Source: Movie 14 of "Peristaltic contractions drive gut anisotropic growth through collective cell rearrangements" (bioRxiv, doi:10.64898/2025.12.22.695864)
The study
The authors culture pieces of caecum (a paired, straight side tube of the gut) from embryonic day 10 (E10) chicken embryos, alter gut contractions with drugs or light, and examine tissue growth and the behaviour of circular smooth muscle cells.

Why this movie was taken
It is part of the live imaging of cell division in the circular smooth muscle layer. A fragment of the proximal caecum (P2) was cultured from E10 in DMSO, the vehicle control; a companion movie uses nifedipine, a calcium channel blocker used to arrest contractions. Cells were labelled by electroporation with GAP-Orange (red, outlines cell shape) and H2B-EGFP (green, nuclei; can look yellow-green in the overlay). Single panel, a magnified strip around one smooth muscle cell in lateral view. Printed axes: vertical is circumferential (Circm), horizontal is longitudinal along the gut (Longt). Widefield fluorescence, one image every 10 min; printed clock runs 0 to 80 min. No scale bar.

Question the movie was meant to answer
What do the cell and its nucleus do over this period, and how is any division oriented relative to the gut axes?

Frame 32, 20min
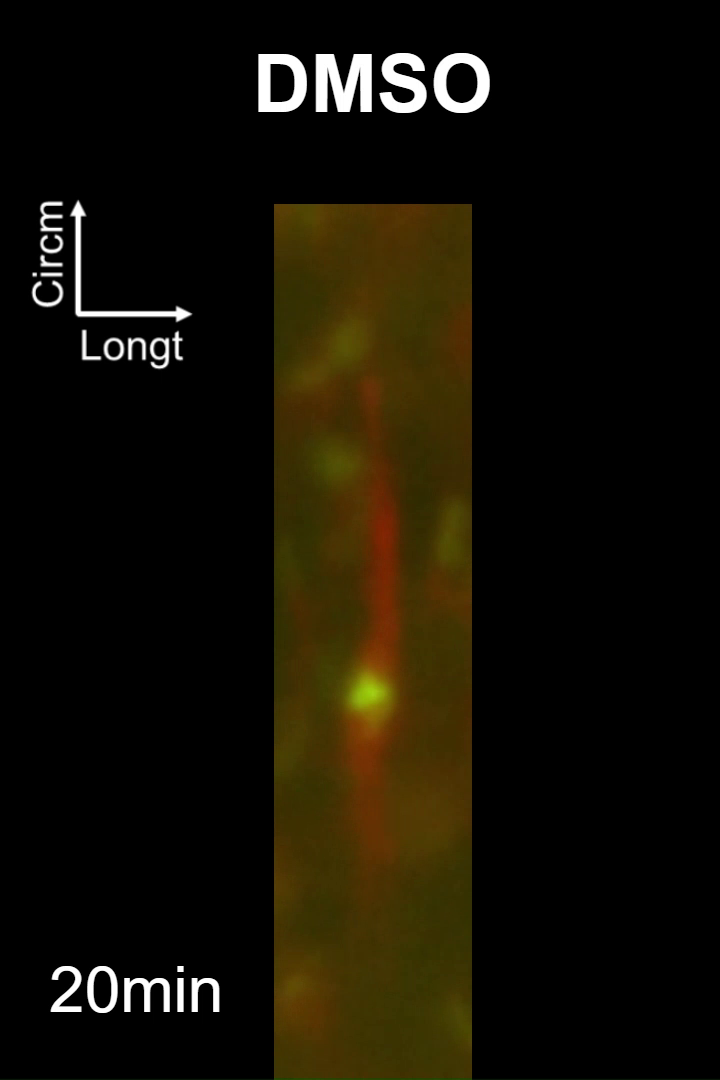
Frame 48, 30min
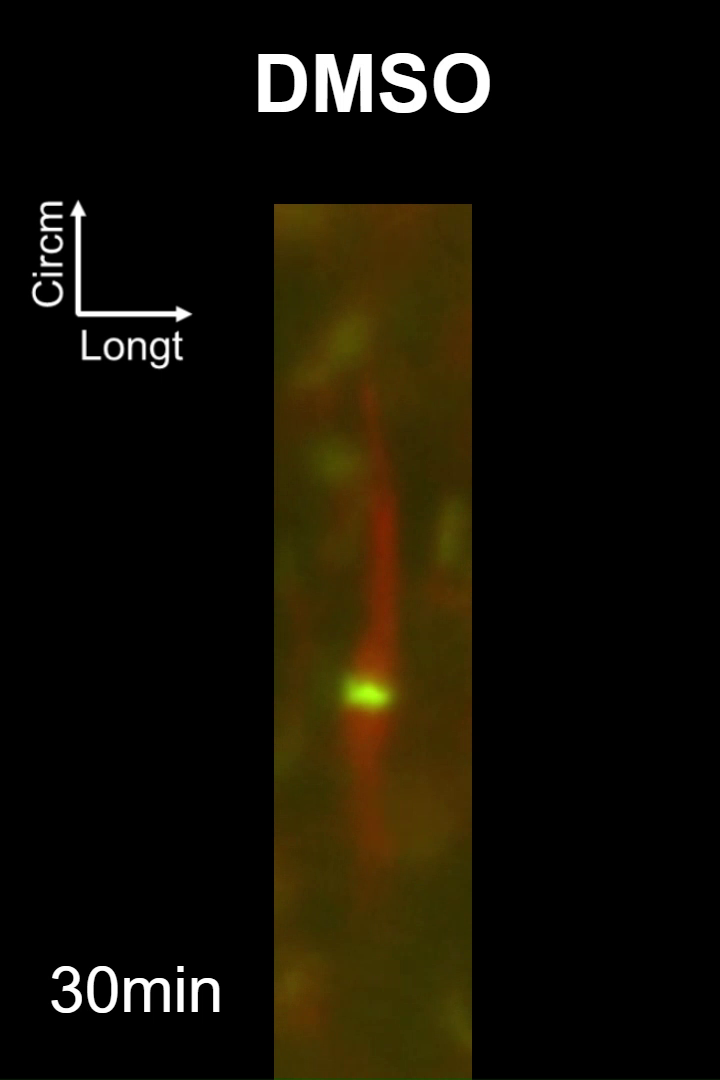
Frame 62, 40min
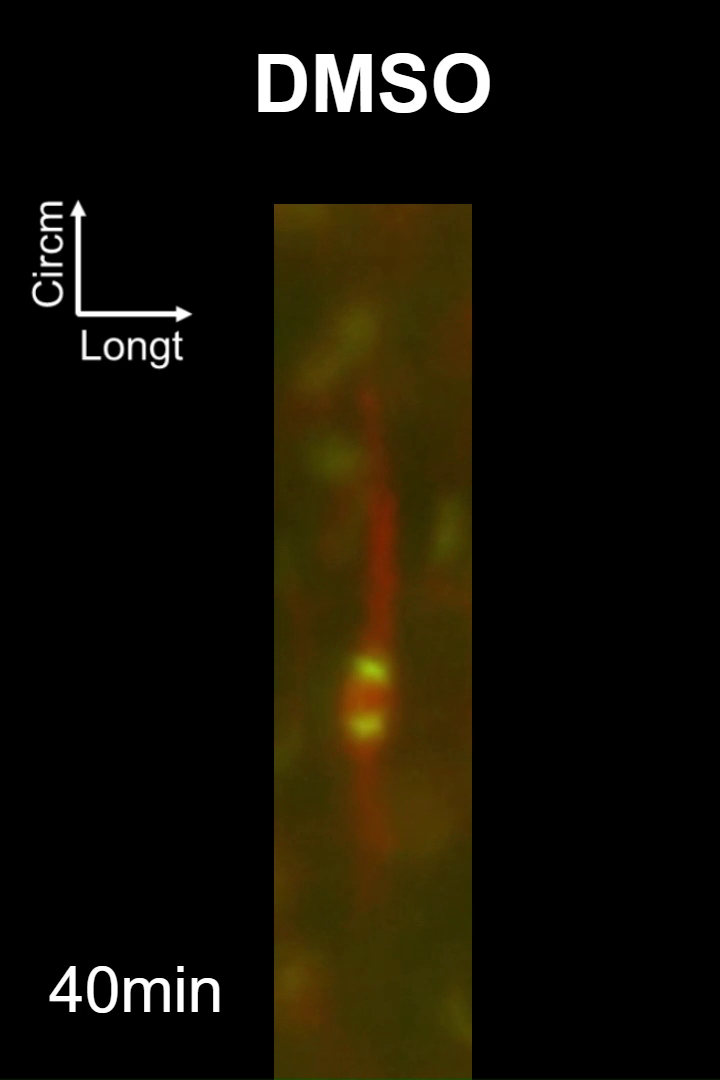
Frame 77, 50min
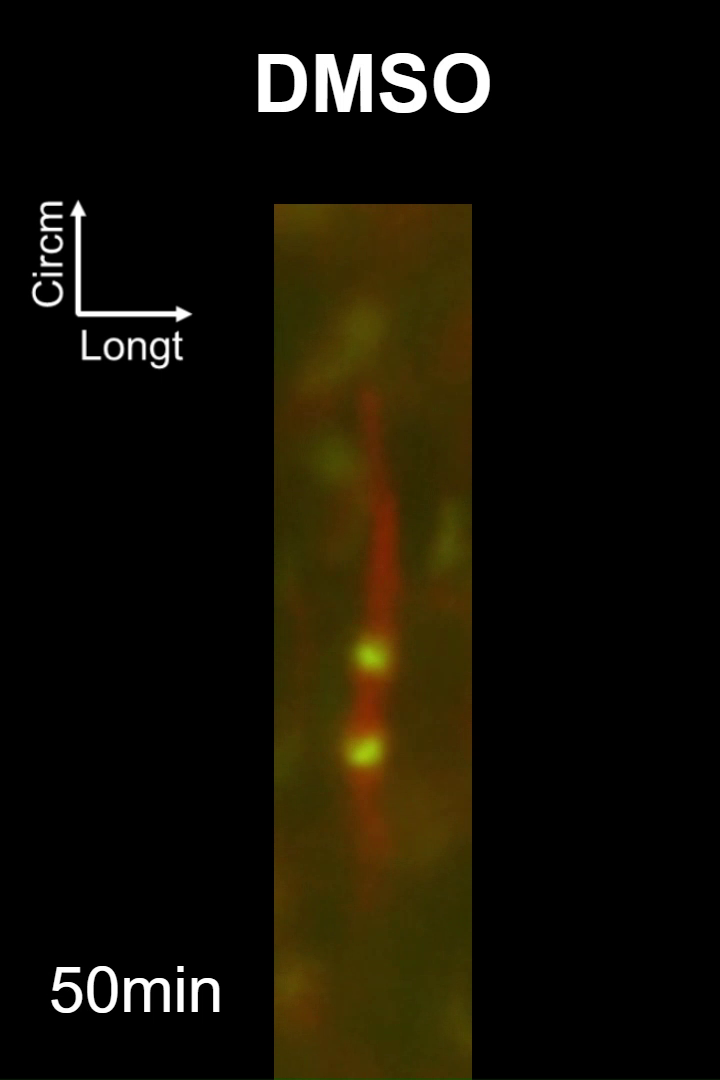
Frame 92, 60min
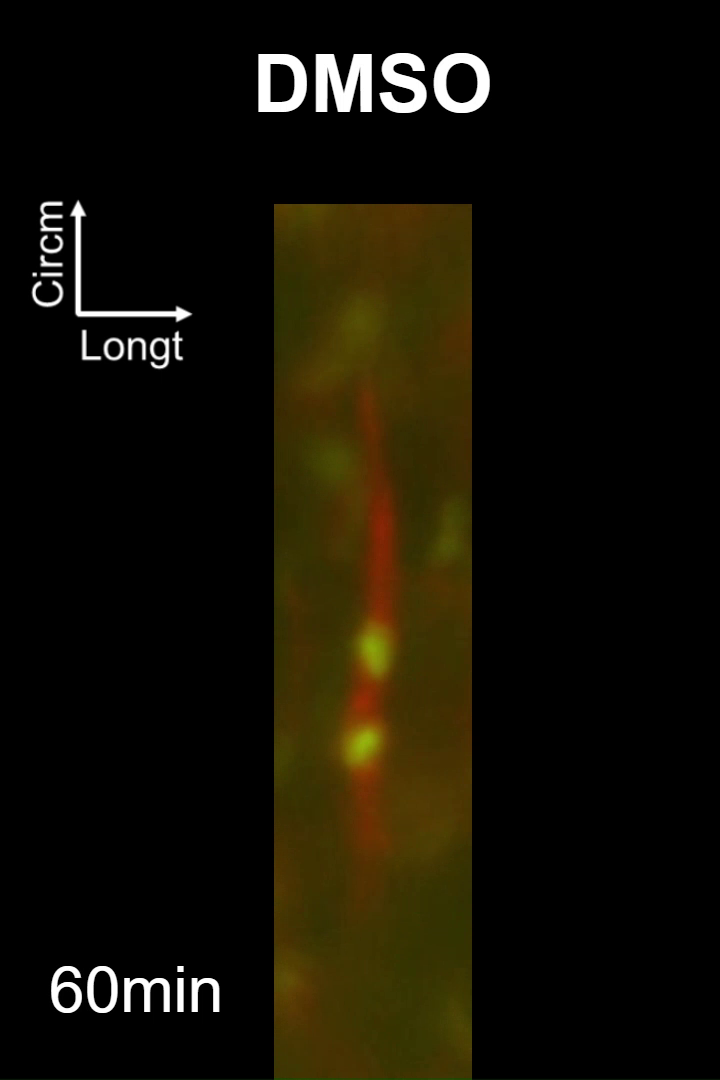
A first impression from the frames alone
The cell divides without withdrawing either long process. Seen: GAP-Orange shows a process on each side of the chromatin at every time point, from condensed chromosomes (20 min) through the plate (30 min) and separated chromatids (40 min) to two oval nuclei (80 min). Only the cell body swells. Established: many cultured cells withdraw and round up by metaphase, but elongated endothelial cells and collagen-confined cells can stay extended. Inference: a muscle cell could keep its tissue attachments, and perhaps force transmission, while it divides. The processes could also carry the circumferential axis through mitosis to the daughters.

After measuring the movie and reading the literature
Gut muscle cell divides while staying stretched out
In cultured embryonic chick gut, one spindle-shaped muscle cell goes through mitosis with both long arms still visible and about as long as before, while its middle swells slightly.

What could not be tested comes first: no second cell is sparse enough to repeat this, and nothing here measures adhesion, force or 3D ownership of the arms. The claim is about 1 of 1 readable division.

Many animal cells pull in their arms and round up to divide. This circular smooth muscle cell of the embryonic chick caecum does not. The movie contains nine real images. In every one, including the metaphase plate at 30 min and separated chromatids at 40 min, a red membrane-labelled arm runs up and another down, above a background null. When I digitally erased the arms, or left only half their signal, the measured tips moved far inwards, so a withdrawal would have been seen. The body widens about 17% while arm width is unchanged.

One measurement went the other way. In Movie 14 the span dips 12% by 40 min and recovers, and arm fluorescence falls about 20%. Movie 12 contains the same cell with a longer baseline, and there the span through mitosis stays at or slightly above its pre-mitotic value. The outer upper arm still dims somewhat. I therefore do not claim tip retraction.

Do the arms belong to this cell? The upper shaft holds no second labelled nucleus. In Movie 12 the red band runs through the nucleus for about three hours before division and stays with both daughters afterwards. Widefield blur still permits part of an arm to be a neighbour.

Replication is weak. The nifedipine cell of Movie 15 divides in a continuous red file shared by several nuclei. Other Movie 13 divisions are crowded, and one looks compact, a possible counterexample.

The best explanation is a non-rounding, or isomorphic, mitosis, already described for elongated endothelial and neural crest cells in vivo. Collagen-confined cancer cells also stay elongated though most withdraw protrusions; fibroblasts in fibrin reportedly keep theirs. The preprint prints this cell with its arms in Fig. 4d and draws them retained in Fig. 4e; the passages I read neither remark on avoided rounding nor measure it. Fig. 3f gives interphase lengths that fit this cell.

My searches found no live-imaged smooth muscle example, so this is a new case of a known kind, already visible in the source figure. Attachment, force transmission and axis inheritance remain reasonable guesses. Confocal imaging of many sparse cells with adhesion markers would settle generality; cutting one arm at metaphase would test tension.

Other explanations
1) Part of an arm is an overlapping neighbour: about 12%. For: widefield, lateral offset, brightness step in the upper arm. Against: no labelled second nucleus in the upper shaft and continuity for hours; a neighbour with its nucleus elsewhere or unlabelled is not excluded. 2) Arms thin to retraction fibres: about 8%. For: arm red falls about 20%; the outer upper arm dims in Movie 12. Against: unchanged width, though blur limits it; at least half of signal remains by the erasure test. 3) Transient tip shortening of about 12%: about 15%; suggested in Movie 14, not reproduced in Movie 12 for the same cell. 4) Withdrawal and regrowth between frames: under 3%; three consecutive mitotic images show arms. 5) Video artefact or repeated frames: under 2%; 9 distinct images. 6) Green bleed-through: rejected for arms; may inflate body red at metaphase.

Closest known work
Nearest: PMC7619237 (opened): elongated endothelial, trunk neural crest and other mesenchymal-like motile cells divide isomorphically in vivo, preserving pre-mitotic shape. Same phenomenon and link to elongation; differs in cell type (smooth muscle not found in the passages read; the list of seven types is in a supplement I could not see) and in asymmetry, not tested here. PMC4872764 (opened): cells in 3D collagen stay elongated in mitosis and long axis predicts division axis, but more than 95% withdraw their protrusions; it cites 3T3 fibroblasts in fibrin whose long protrusions stay attached with a rounded body and pull on the gel, very close in form. PMC4610218 and PMC7423972: abstract openings only. Left as new: one live example in visceral smooth muscle in cultured organ tissue. Smooth muscle and gut searches returned no such example, within open PubMed Central titles and abstracts.

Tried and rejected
Tip retraction and regrowth, suggested by Movie 14, was dropped because the same cell in Movie 12 shows no shortening. Volume flow from arms to body was not accepted because out-of-cell features also dim. A plate-like-chromatin detector on Movies 12 and 13 recovered the known Movie 14 cell twice and the apparent Movie 15 cell but no other clean division with readable arms; an earlier transient-brightness detector mostly found motion and brightness jumps. Movie 15 arm measurement was rejected because neighbouring nuclei share the file. First crop of the main movie cut the cell off and was redone.

